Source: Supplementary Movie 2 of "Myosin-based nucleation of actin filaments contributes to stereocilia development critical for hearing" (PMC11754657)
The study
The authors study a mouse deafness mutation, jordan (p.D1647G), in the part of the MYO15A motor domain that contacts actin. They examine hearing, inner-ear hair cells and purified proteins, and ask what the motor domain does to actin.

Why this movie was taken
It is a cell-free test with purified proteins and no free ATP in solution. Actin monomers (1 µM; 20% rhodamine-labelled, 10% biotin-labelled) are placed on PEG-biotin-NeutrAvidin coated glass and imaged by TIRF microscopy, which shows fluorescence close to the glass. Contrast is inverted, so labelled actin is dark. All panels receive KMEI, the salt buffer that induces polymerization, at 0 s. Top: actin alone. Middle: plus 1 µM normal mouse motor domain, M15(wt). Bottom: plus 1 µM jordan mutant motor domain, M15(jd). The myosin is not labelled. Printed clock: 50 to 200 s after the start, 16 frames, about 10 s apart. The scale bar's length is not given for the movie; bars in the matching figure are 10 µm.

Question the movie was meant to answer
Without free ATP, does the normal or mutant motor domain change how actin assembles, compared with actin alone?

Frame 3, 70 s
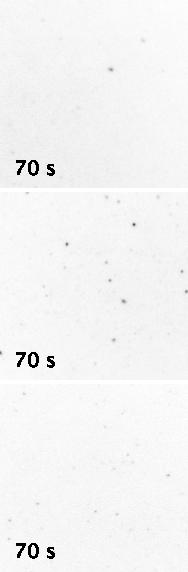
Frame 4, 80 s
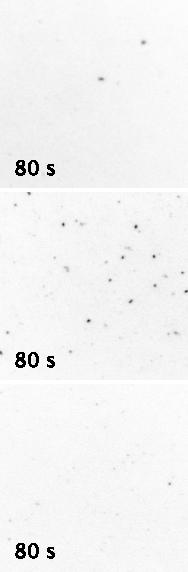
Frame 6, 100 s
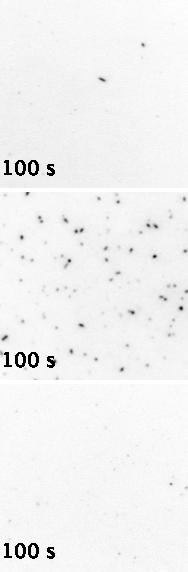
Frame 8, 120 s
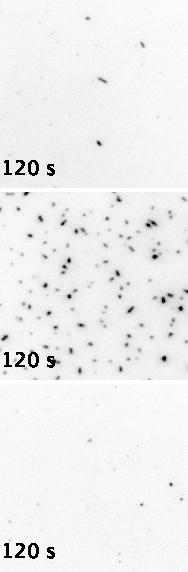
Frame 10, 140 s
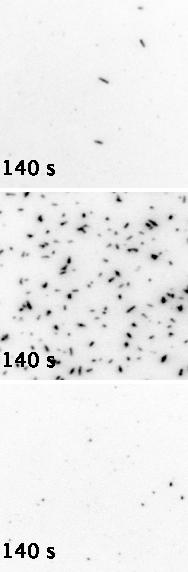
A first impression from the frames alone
Normal motor domain without free ATP multiplies filament number but does not make filaments longer. Frames: assemblies rise from about 12 at 70 s to about 50 at 100 s, 90 at 120 s and 120 at 140 s, while actin alone has four at 120 s. Individual rods with normal protein are no longer, and often shorter, than actin-alone rods. Established knowledge: nucleation limits spontaneous actin assembly. Inference: the motor domain acts mainly on nuclei, without repeated ATPase cycles, which is an unusual role for a motor head and could bear on stereocilia growth. Enhanced capture of actin at the glass is the main rival.

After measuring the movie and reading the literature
Myosin 15 head seeds many short actin filaments
Without free ATP, the normal myosin 15 head makes many more actin filaments appear on the glass and each one grows more slowly, which is what the source paper and its companion paper already report.

Not tested first: no movie adds preformed filaments, so capture at the glass cannot be ruled out from images, and the no-ATP condition is one recording per protein.

On their own, actin monomers assemble slowly because nuclei are rare; once made, a filament grows steadily (established knowledge). The first reader saw the normal myosin 15 head multiply filaments without lengthening them, and inferred an action on nuclei.

The multiplication is real. At 200 s the normal-head field has 110 objects and actin alone has 7; at 100 s, before crowding or saturation, 55 and 2. Three thresholds agree from 80 s onward. The reader's counts are close to mine. After about 150 s rods merge, so the plateau is uncertain. The jordan field shows no burst, though it has slightly more spots than actin alone (15 and 11 peaks).

Normal-head rods also lengthen more slowly. Restricting to objects born on bare glass, slopes are 6.3-7.1 nm/s in 66-68 tracks against 13.0-14.8 in only 3-4 actin-alone tracks, at each of three thresholds. Length at age 60 s also differs each time, but at 40 s one threshold gives p=0.055. The ranges overlap: 9-16 normal-head tracks grow as fast as the slowest actin-alone track. The paper's 40 filaments per condition carry this point better than the movie.

Are these new filaments? Of 100 normal-head objects born on bare glass, 10 are first seen longer than 0.9 µm and one longer than 1.2 µm, and 65 of 68 tracked then lengthen. That fits nucleation, but very short filaments landing would look alike. Births near existing objects slightly exceed chance at two of three thresholds, so a minority may be splits or severing.

The decisive test is the paper's. The reader said that bulk assembly without a shortened lag would refute the idea; in ATP-free pyrene assays the half-time falls from 1091 to 124 s. Movie 1, with ATP, shows a late burst, 66 objects against 24 at the end, although the normal-head field was modestly ahead early.

The finding is already in print. The title, abstract and Results state it; Fig. 7G-I shows this experiment, its density and its slower elongation. My densities, 0.12 and 0.008 per µm2, match Fig. 7H. The companion paper PMC9299544 reports the same two opposing effects. The one correction to the reader is that the head also slows elongation. Nucleation is supported, mainly by the bulk assay; the rigor state and any role in stereocilia are not tested by this movie. Nothing new remains.

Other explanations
1. Enhanced capture at the glass (main cause 5%). For: biotin actin on NeutrAvidin, no capture control. Against: bulk pyrene assembly is accelerated; only 1 of 100 bare-glass births is longer than 1.2 µm and 65 of 68 tracked lengthen. A partial contribution stays open.
2. Severing (2%). For: normal-head births within 3 px of an earlier object were 23, 26 and 28% vs 24, 22 and 18% expected at random, a mild excess at two of three thresholds, which cluster splitting would also give. Against: most births, 94-103 of 130-136, are on bare glass; actin alone has only 2-4 filaments by 100-120 s. Drifting fragments are not excluded by this.
3. Display or counting artefact (<1% for the burst). Against: three thresholds agree, little saturation, Fig. 7H replicates.
4. Shorter only because younger. Against: slower slope at all three thresholds; but only 3-4 actin tracks. Fig. 7I has 40 filaments each.

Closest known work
PMC11754657 (source, opened): same experiment, result and interpretation.
PMC9299544 (companion, Sci Adv 2022, passages opened; its figures not viewed): same ATP-free TIRF assay with normal myosin 15 head, higher filament density, elongation about 7.5 vs 16 nm/s, nucleation said to dominate. Differs by adding Mg-ADP and cryo-EM structures. Both papers cite earlier muscle S1 nucleation studies, which I did not open. Nothing is left as new.

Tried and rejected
Brightness per length as a sign of bundling: values overlap, late frames crowded. Peak gain and loss as turnover: confounded by flicker and splitting. Lengths at equal clock time: 1-4 isolated actin rods, replaced by age-matched lengths and bare-glass births. Jordan growth: measured slope 1.3-2.9 nm/s on 4-9 tracks, well below the about 9 nm/s of Fig. 7I; most jordan objects stay near the blur floor, so I make no jordan elongation claim. Jordan as fewer than actin alone: not so, it has 15 vs 11 peaks at 200 s, small spots; the only claim kept is no burst.

